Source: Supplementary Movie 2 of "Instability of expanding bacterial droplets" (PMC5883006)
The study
The authors place a magnetised nickel particle (30-40 µm radius) in a hanging drop of concentrated swimming Bacillus subtilis (about 2 × 10^10 cells per cm³). The particle sinks to the bottom of the drop and is spun by a rotating horizontal magnetic field, which stirs up a vortex; the field can then be stopped. They study how the bacteria distribute themselves while the particle spins and after it stops.

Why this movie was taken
It is the 400 Hz case, in a set filmed at different rotation frequencies. It appears to be bright-field microscopy of wild-type-looking, unlabelled bacteria (strain 1085 was used for bright field); there is no fluorescent marker. Darker grey means more bacteria, brighter means fewer. The solid black object is presumably the nickel particle. Single panel, with no clock, scale bar or label for rotation on or off. Frame interval is not stated; the particle, about 60-80 µm across, gives a rough scale. It is not stated whether the clip begins before, during or after spinning.

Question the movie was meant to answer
How are the bacteria distributed around the particle, and how does that distribution change over time in relation to its rotation at 400 Hz?

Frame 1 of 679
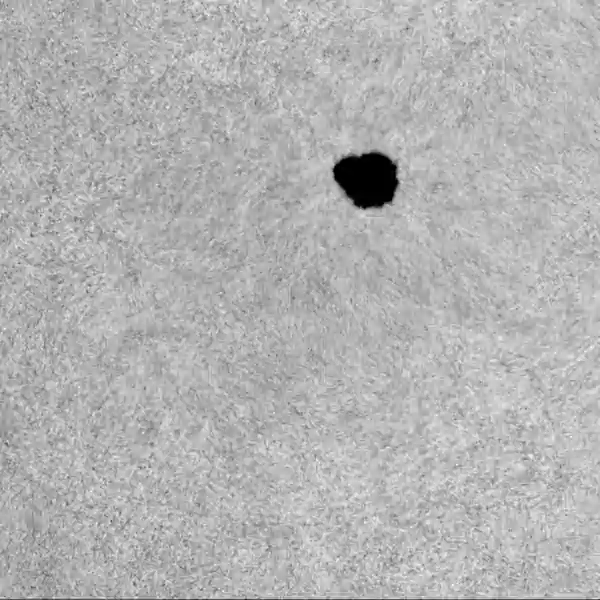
The system is a dense suspension of swimming *Bacillus subtilis* around a nickel particle. Each cell is a rod a few micrometres long that bundles its rotating flagella behind it and pushes itself along, typically at tens of micrometres per second. At about 2 × 10^10 cells per cm³, neighbours affect one another through the flows they generate and through collisions, so such suspensions often form short-lived swirls and jets. These cells also need oxygen, which enters through the drop's air surface.

Spinning the particle should add a vortex whose shear is steepest beside it. Shear rotates and aligns elongated cells, so it can redirect their swimming. Passive cells would mostly be carried around in circles, but swimmers can cross streamlines and might gather or thin out. The movie tests this at 400 Hz.

At this moment the bacteria are spread almost evenly, with no distinct cleared zone or dense ring. The population is slightly paler and smoother close to the particle, which could be mild depletion, early flow or simply focus on the curved drop surface. The particle's sharp, irregular outline suggests that it is not yet spinning, although a very short exposure could also freeze it. One frame cannot show whether the cells are moving collectively.

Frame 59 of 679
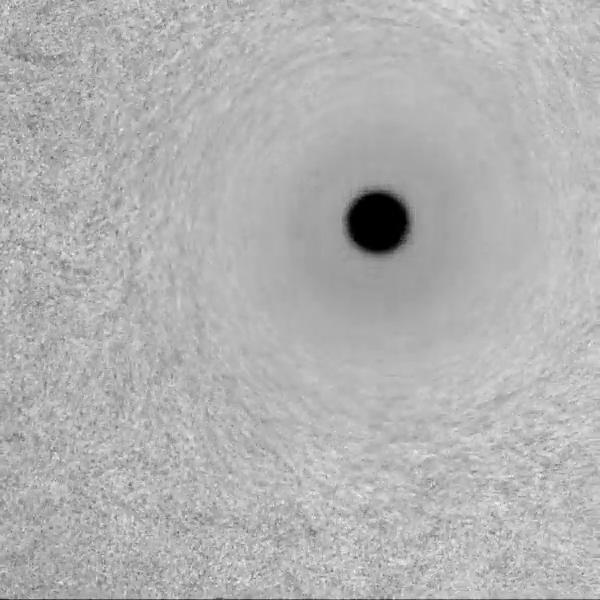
The particle starts spinning between frames 49 and 59, and the bacteria around it are swept into a vortex. Until then it kept one orientation and only drifted slowly, confirming that it was at rest, while the cells stayed nearly evenly spread. Now its irregular outline has averaged into a disc, and the cell texture is drawn into concentric arcs two to three particle diameters out. Closer in, the cells probably move too fast to be resolved, so the smoothness there is motion blur, not clearing. Farther away, the suspension keeps its random grain, as expected for a flow that weakens with distance.

The zone around the particle is already slightly darker, with a paler surround. Blur alone should not darken the average, so cells may be starting to gather inward, perhaps because shear biases their swimming direction. Inward flow or an optical effect of the deformed drop surface could also explain it; continued darkening would favour accumulation.

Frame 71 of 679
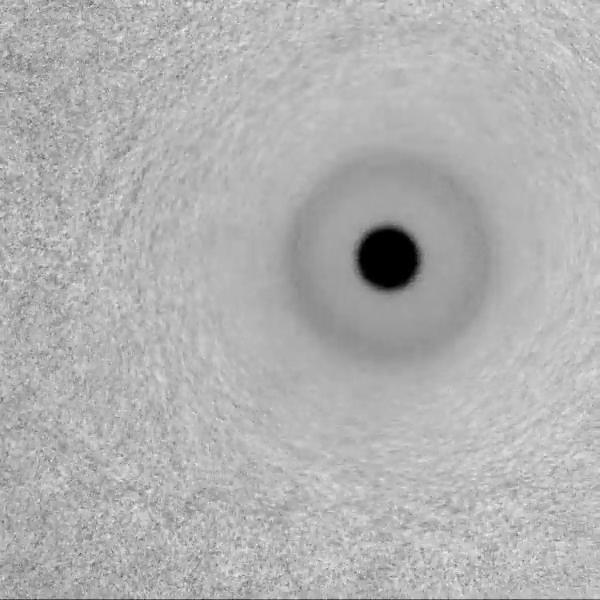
The bacteria are redistributing within the vortex, and the diffuse dark zone of the last note has resolved into a dense ring about three particle radii from the particle's centre. The ring is faint by frame 61, then darkens steadily and widens slightly. The fluid inside it stays about as dark as it was and clearly darker than before spinning, so cells still gather across the whole inner zone and most strongly at its edge; nothing shows them clearing from beside the particle. The ring stays centred on the particle as it drifts by more than its own radius, so the vortex organises it, not a fixed feature of the drop.

In vortices driven by similar particles at much lower rotation rates, motile *B. subtilis* swam outward along unwinding spirals and left a depleted zone, while dead cells stayed evenly spread (PMC4814579). Outward swimming could therefore help feed the ring here. At 400 Hz, secondary circulation driven by the spinning particle probably contributes, and a dense shell seen in projection would also look like a ring. Without non-motile cells for comparison, the movie cannot separate these.

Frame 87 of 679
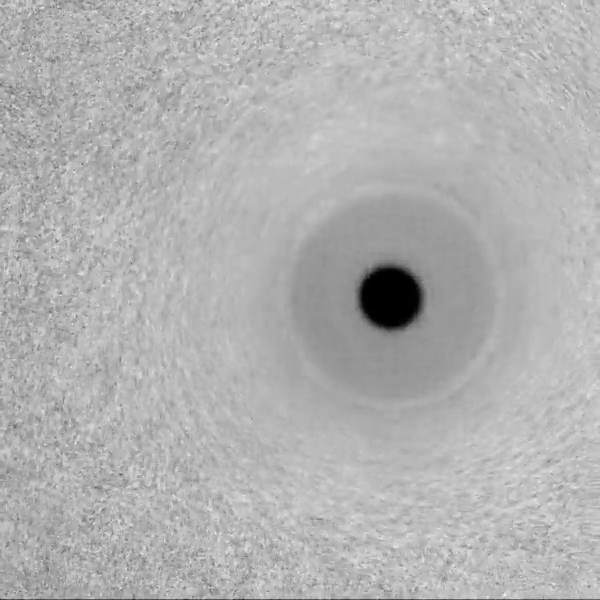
The bacteria have gone from a ring to a dense, nearly uniform disc around the still-spinning particle, bounded by a narrow cell-poor rim. The ring first broadens outward until about frame 76, then loses contrast as the fluid inside it darkens. By frame 82 a thin pale line separates the inner zone from the fading outer band, and by frames 84-87 it encloses a sharp-edged disc with a radius of about three and a half particle radii. The filling of the interior strengthens the case for inward gathering.

Such a sharp edge would not survive free swimming for long, so something probably keeps confining the cells. Perhaps secondary circulation gathers fluid toward the particle while shear-reoriented swimmers fail to follow it back out, collecting in a layer above or below the particle and draining the rim. Refraction at a steep density edge could brighten the rim too, and this projection cannot show the layer's depth.

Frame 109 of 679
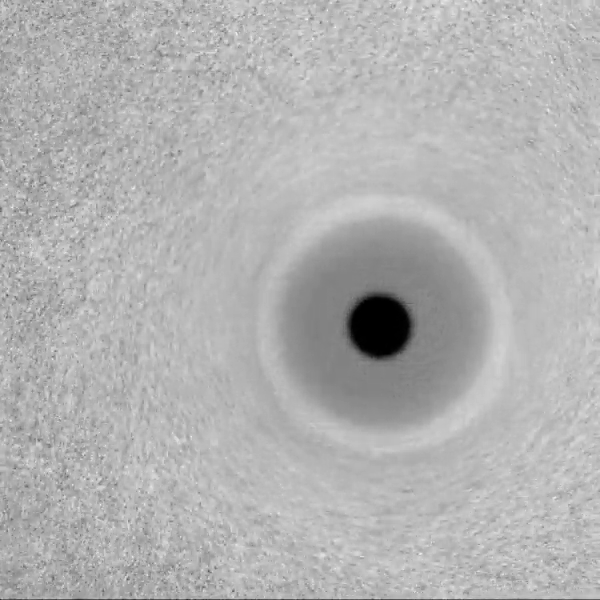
The bacteria keep concentrating around the spinning particle, and the surrounding cell-poor rim grows with them. The disc darkens steadily while its radius holds at about three and a half particle radii, so cells are packing into the same projected area rather than just being rearranged. Meanwhile the rim goes from a thin line to a pale band roughly 30-40 µm wide, mostly by spreading outward. A band this broad is hard to explain by edge refraction alone, so real depletion now looks more likely. The pairing suggests that the disc draws at least part of its cells from the rim faster than the outer suspension refills it.

The disc's edge also softens, perhaps because swimming and collisions spread cells across it. Disc and rim follow the drifting particle, so its flow must keep rebuilding them. Probably secondary circulation brings cells inward and shear-disrupted swimming hinders their escape, but the frames show neither process directly, and a thicker layer in projection would also look darker.

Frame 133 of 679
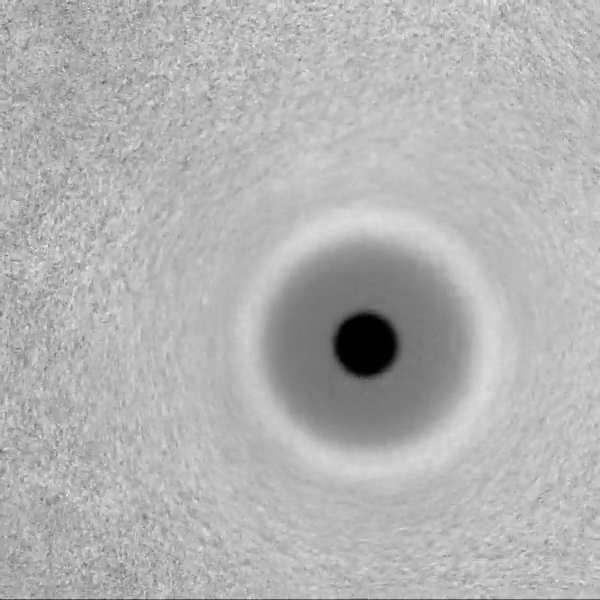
The spinning particle keeps loading bacteria into the disc without expanding it. The disc darkens gradually while its radius still holds at about three and a half particle radii. If crowding set the boundary, added cells should push it outward. A fixed edge suggests instead that the flow sets it, perhaps where shear or secondary circulation becomes too weak to hold swimmers, although cells could also be stacking in depth.

The cell-poor rim becomes paler and widens to roughly 35-45 µm, still mainly outward, and fades gradually into the suspension. That fits depletion spreading outward as swimmers from farther away only partly replace those lost. If darkness tracks cell number, though, the rim has lost less than half of what the disc has gained, so cells probably also arrive from farther out or from another depth. Disc and rim stay concentric with the particle as it drifts by nearly its own radius, so cells are carried along or re-gathered quickly. The rim's continued growth indicates that the distribution has not yet reached steady state.

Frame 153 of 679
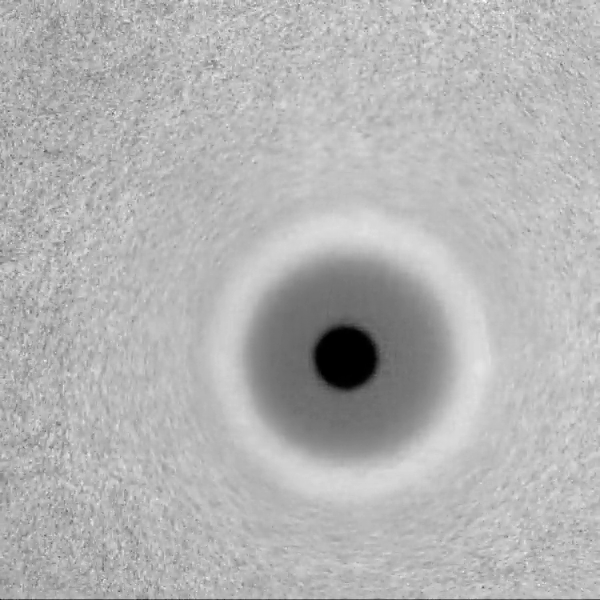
The spinning particle is still drawing bacteria from the surrounding fluid into the disc, now as a slow continuation of the established pattern. The disc darkens slightly and its radius holds at about three and a half particle radii, supporting the idea that the flow, rather than crowding, sets its boundary. The cell-poor rim, however, gradually widens outward to roughly 45-55 µm, so depletion still outpaces resupply from the outer suspension. Swimmers arriving from outside probably cross the rim and are retained in the disc, though cells leaving the rim could also be moving up or down out of view.

The particle drifts about four-fifths of its radius, yet disc and rim stay nearly concentric, with no obvious cleared trail behind it. The dense population is therefore either carried with the vortex or rebuilt faster than the particle moves. Blurred cell motion still hides which, and individual swimming directions cannot be followed inside the disc.

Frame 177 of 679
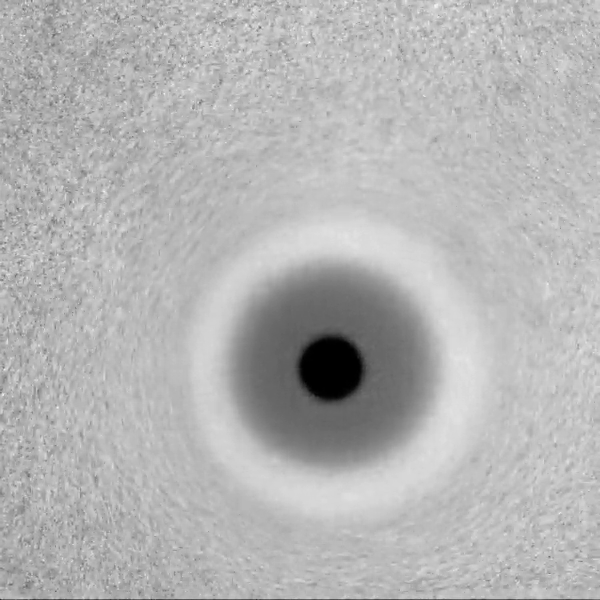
The bacteria keep accumulating around the spinning particle, but slowly. The disc darkens slightly at a nearly unchanged radius of about three and a half particle radii, so the trapped population is still growing within a boundary that has held since about frame 91. The cell-poor rim widens a little more, to about 50-65 µm, and its outer edge blends further into the suspension. Depletion therefore still outpaces resupply, though the small changes suggest the two are approaching balance.

The disc's edge is also more gradual than when it first formed. Cells there probably swim or are jostled outward while the flow returns them, making the boundary a balance between inward transport and spreading rather than a sealed wall. A disc whose thickness tapers outward would look similar.

The particle drifts another half radius or so, and disc and rim remain nearly centred on it, so the confinement still travels with the vortex.

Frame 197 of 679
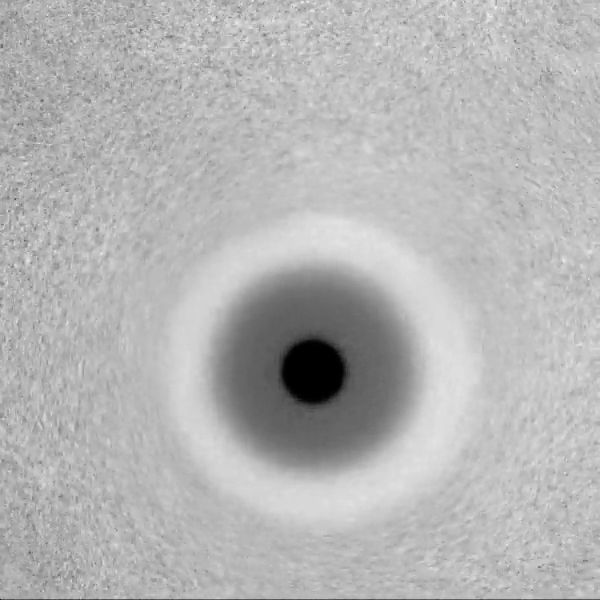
The disc of trapped bacteria and the depleted rim around it both travel with the drifting, spinning particle. Over this interval the particle moves a little over half its radius. The disc stays centred on it, slightly darker and about 3.4 particle radii across its radius, so loading continues slowly. The cell-poor rim keeps widening, and its outer boundary as a whole advances by about as much as the particle, so the flow carries or rebuilds the whole pattern at this pace.

The rim is mildly lopsided, roughly 50-65 µm wide ahead of the particle and 65-85 µm behind, but it was about equally lopsided when the interval began, so this is not a new lag. Cells may be resupplied unevenly, since the suspension is slightly darker ahead of the particle, or the sloping drop may skew the rim. Fresh suspension met in front could supply the disc's remaining gain.

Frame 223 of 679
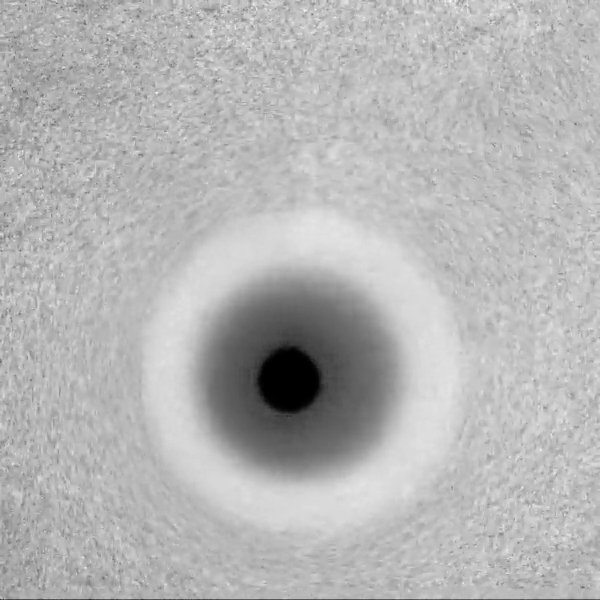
The vortex that holds the bacteria weakens abruptly between frames 221 and 223, as the particle lurches sideways by about a third of its radius. Beyond the rim, cells that fast flow had smeared become easier to resolve. Their streaks still follow concentric arcs, however, and the particle's outline is still far rounder than it was at rest, so stirring has probably slowed rather than stopped. Perhaps the particle slipped out of step with the field or changed height; a change of focus could sharpen cells too, but would not explain the jump. The particle now sits off-centre, because disc and rim have hardly moved.

Until then the disc stays centred on the drifting particle and keeps darkening slowly at about 3.4 particle radii, so loading had not ended. The bacteria are densest near the particle and grade to a paler margin. That gradient was already building under steady spinning, so it does not by itself show cells escaping. The rim has not visibly refilled, so most cells have not dispersed.

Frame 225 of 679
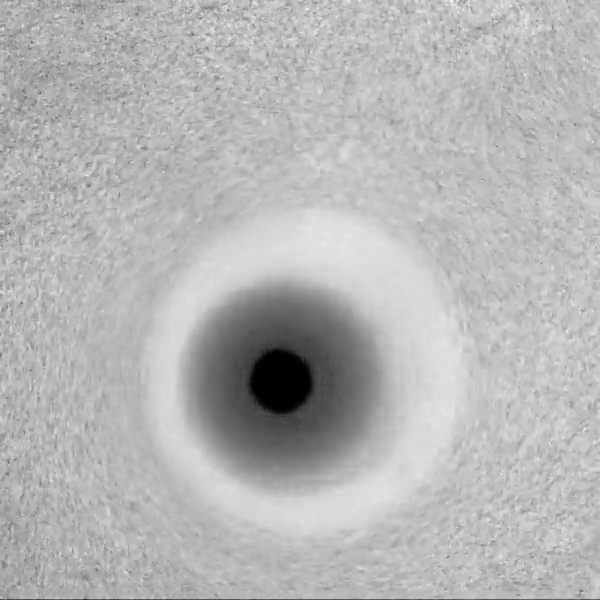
The disc of trapped bacteria moves after the particle and closes most of the offset within two frames, so the vortex is still running and still holds the cells. The particle's outline is close to a blurred disc, and the cells outside the rim still lie in concentric arcs, although they remain better resolved than before the lurch, which fits a weaker flow. The particle shifts a further 0.3 of its radius and the disc about half.

The disc contracts slightly as it moves, to about 3.2 particle radii, and stays dark, so the cells are probably carried together by the flow; independent swimming would scatter them. The rim's outer edge hardly moves, leaving the depleted zone about 45-60 µm wide ahead and 90-120 µm behind. After such a fast displacement the rim's outer part is a record of where cells were lost. The disc's trailing margin is more diffuse, perhaps with cells left behind or not yet drawn back in.

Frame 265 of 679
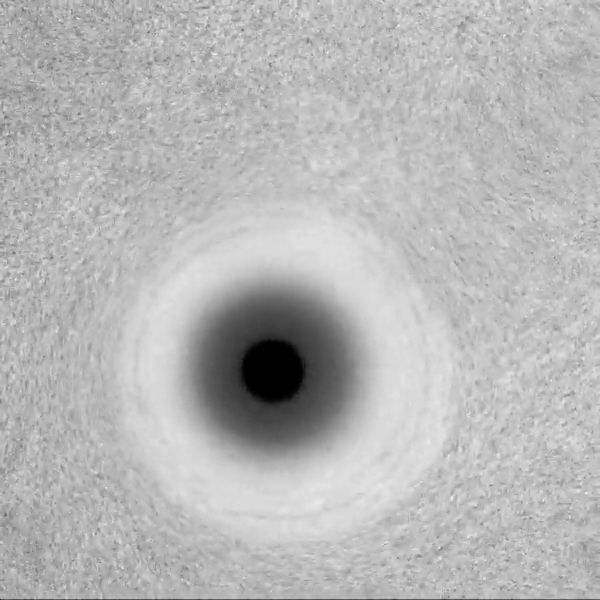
The vortex keeps running around a particle that now drifts little, but it stays weaker than before the lurch, and the bacteria settle into a smaller, denser disc. Cells beyond the rim become steadily easier to resolve, while their streaks remain concentric. The disc shrinks from about 3.2 to 2.9 particle radii, mostly by frame 251, and darkens near the particle. Its area falls by nearly a fifth and its total excess darkness does not rise, so compaction alone could explain the darkening without new recruits. The boundary that had held is therefore adjustable. A slower flow would plausibly hold cells only closer in; in the same study's 160 Hz clip the disc reaches only about 2.2 particle radii. A change in particle height is another possibility.

The lopsided rim also resets. By frame 232 a curved streak of denser suspension cuts across its trailing side, leaving part of the old cleared zone as a pale crescent that fades by about frame 245. The rim then becomes more even and widens to about 85-110 µm, mainly as the disc retreats. Fine concentric arcs within it suggest that shear winds incoming fluid into thin sheets of cells, mixing away the old asymmetry faster than swimming alone probably could.

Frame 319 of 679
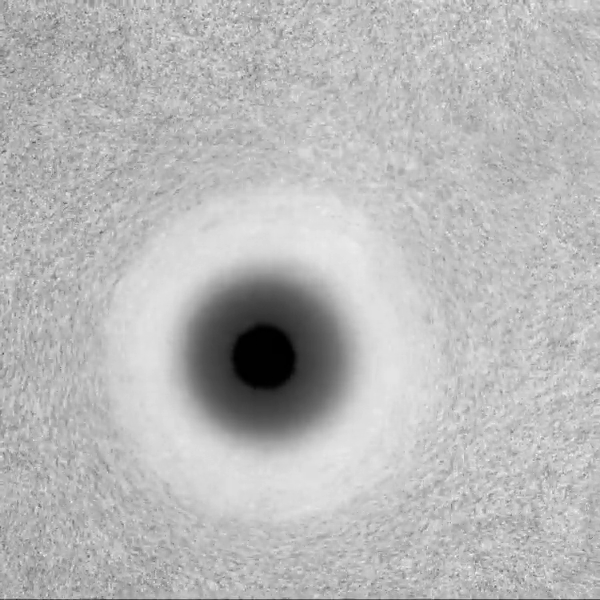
The weakened vortex now holds the bacteria in a nearly steady pattern. The disc contracts very slightly, from about 2.9 to 2.85 particle radii, and darkens a little, while its total excess darkness stays level. Slight further packing of the cells already held is therefore enough to explain the change, without new recruits. The cell-poor rim keeps a width of roughly 85-115 µm but still pales somewhat, so cells leave it slightly faster than swimmers replace them.

The particle drifts about half its radius over these 54 frames, much more slowly than before the lurch, and the rim's outer edge moves with it and becomes more nearly concentric. So the rim was thrown off-centre by the sudden lurch but keeps up with slow drift. The fine arcs within the rim also fade, probably because shear has drawn the sheets of cells too thin to distinguish and swimming has blurred them, or because the disc has captured those cells.

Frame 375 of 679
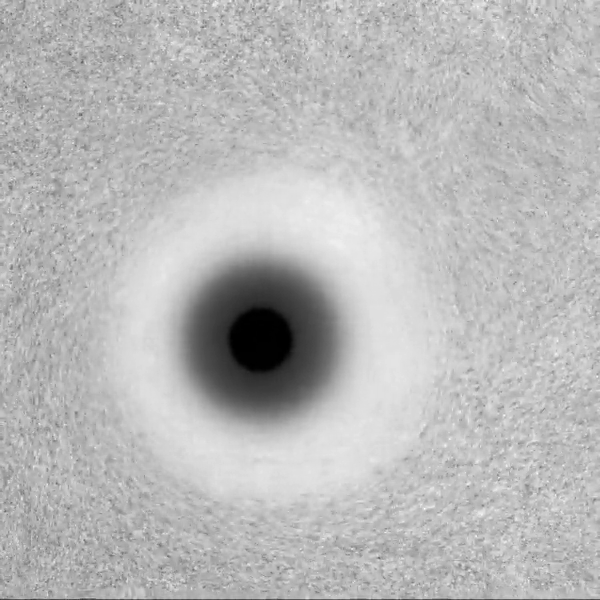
The spinning particle keeps the bacteria trapped in an almost steady state, with only slow further packing. The disc darkens a little and contracts slightly, from about 2.85 to 2.8 particle radii, mostly by frame 347. A change this small could come from closer packing of the cells already held, so it does not require new recruits. Its soft edge persists, as expected if swimming and collisions keep spreading cells outward while the flow returns them.

The particle drifts about half its radius again, and both the disc and the rim's outer edge follow. This supports the view that the rim can keep up at this slow drift. The rim averages roughly 90-120 µm wide and hardly changes, so loss and resupply of cells appear nearly balanced, although they can still be exchanging across it unseen. Such crowded cells probably consume oxygen quickly, and stirring may help replenish it, but the movie reports neither oxygen nor individual motility inside the disc.

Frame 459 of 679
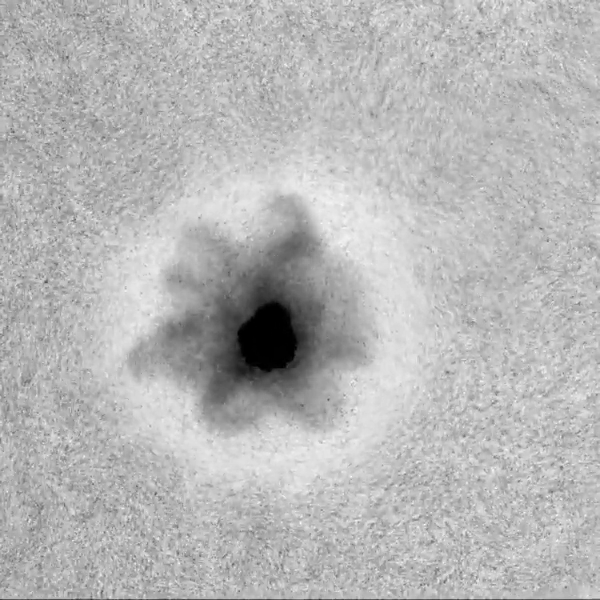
The vortex that held the bacteria has stopped, and the trapped population is bursting outward as collective plumes. The disc stays nearly steady through frame 435; by frame 437 the particle shows the irregular outline it then keeps, so it has come to rest between those frames. Individual cells become resolvable in the rim at once, as the fast flow dies away, and the disc begins to spread straight away. This supports the idea that spinning actively maintained the crowd.

The disc's edge first enlarges smoothly, is scalloped by about frame 445, then breaks into six or seven uneven lobes, the longest reaching more than four and a half particle radii. Independent random swimming should give a smoother, rounder spread, as in the same study's 40 Hz clip, where a much thinner halo fades without lobes. Here cell-poor fluid pushes in between lobes, at one place inside the former disc edge, suggesting that cells and fluid move together. Released from shear, crowded cells probably align with neighbours, and their combined pushing amplifies small bends of the boundary. The lobes turn together by only about ten degrees while forming, so leftover vortex flow is weak; density-driven flow could still contribute. The interior pales as cells spread, but the rim is not yet refilled.

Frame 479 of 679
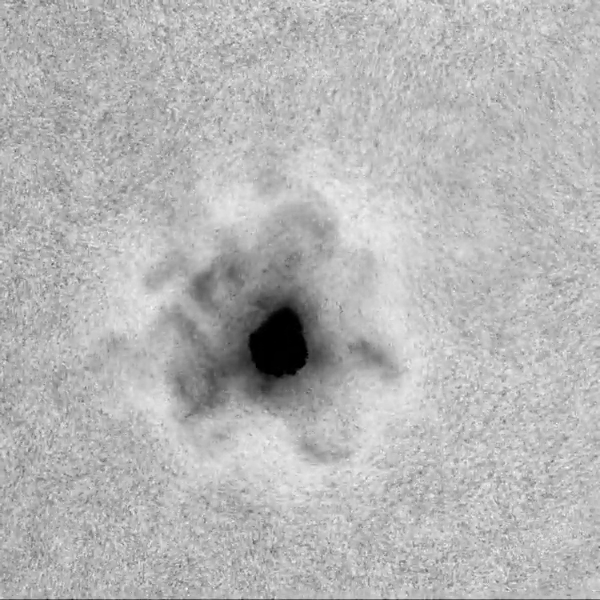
The released bacteria are now mixing into the depleted rim as their plumes stretch, fold and break up. The lobes first lengthen and narrow through about frame 466. Then cell-poor fluid cuts between and behind them, leaving curved bands and patches, some nearly separated from the core. Independent swimming would blur such features, so dense patches sharpening beside pale channels strengthens the case for collective flow: neighbouring cells probably align, drive local jets and swirls, and carry one another along. The lobes show no obvious shared rotation, making leftover vortex flow a less likely main driver, though density-driven flow remains possible.

Much of the former disc pales, but a dense halo stays around the resting particle as it drifts about 0.4 radii. Cells there may not yet have been swept out, or may be held near its surface. The rim becomes ragged and is bridged in places by faint cell-rich tongues, so refilling has begun unevenly, probably from the plumes and perhaps also from outside swimmers.

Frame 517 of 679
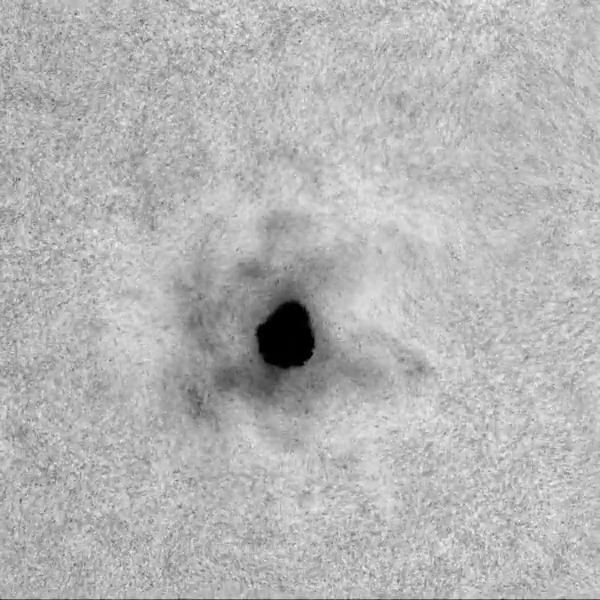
The freed bacteria are now evening out, as collective stirring breaks up the plumes and individual swimming probably blurs what remains. One dense patch at the flank first tightens into a compact knot, through about frame 498, then dissolves by frame 511. Such brief concentration before dispersal fits local swirls folding cell-rich fluid, since independent spreading alone would only dilute it. Other lobes fade into streaks, and the plume on the opposite side stretches outward into a thin, weakening band.

The halo around the resting particle also thins, leaving its densest remnant on one side. This weakens my idea that cells are held at its surface; most seem simply to have been slower to be swept away.

The depleted rim darkens toward the background and regains a grain of resolvable cells, with its outer edge hard to define in places. Plume cells and outside swimmers probably both refill it, though some could be spreading in depth. Pale pockets remain, so mixing is incomplete.

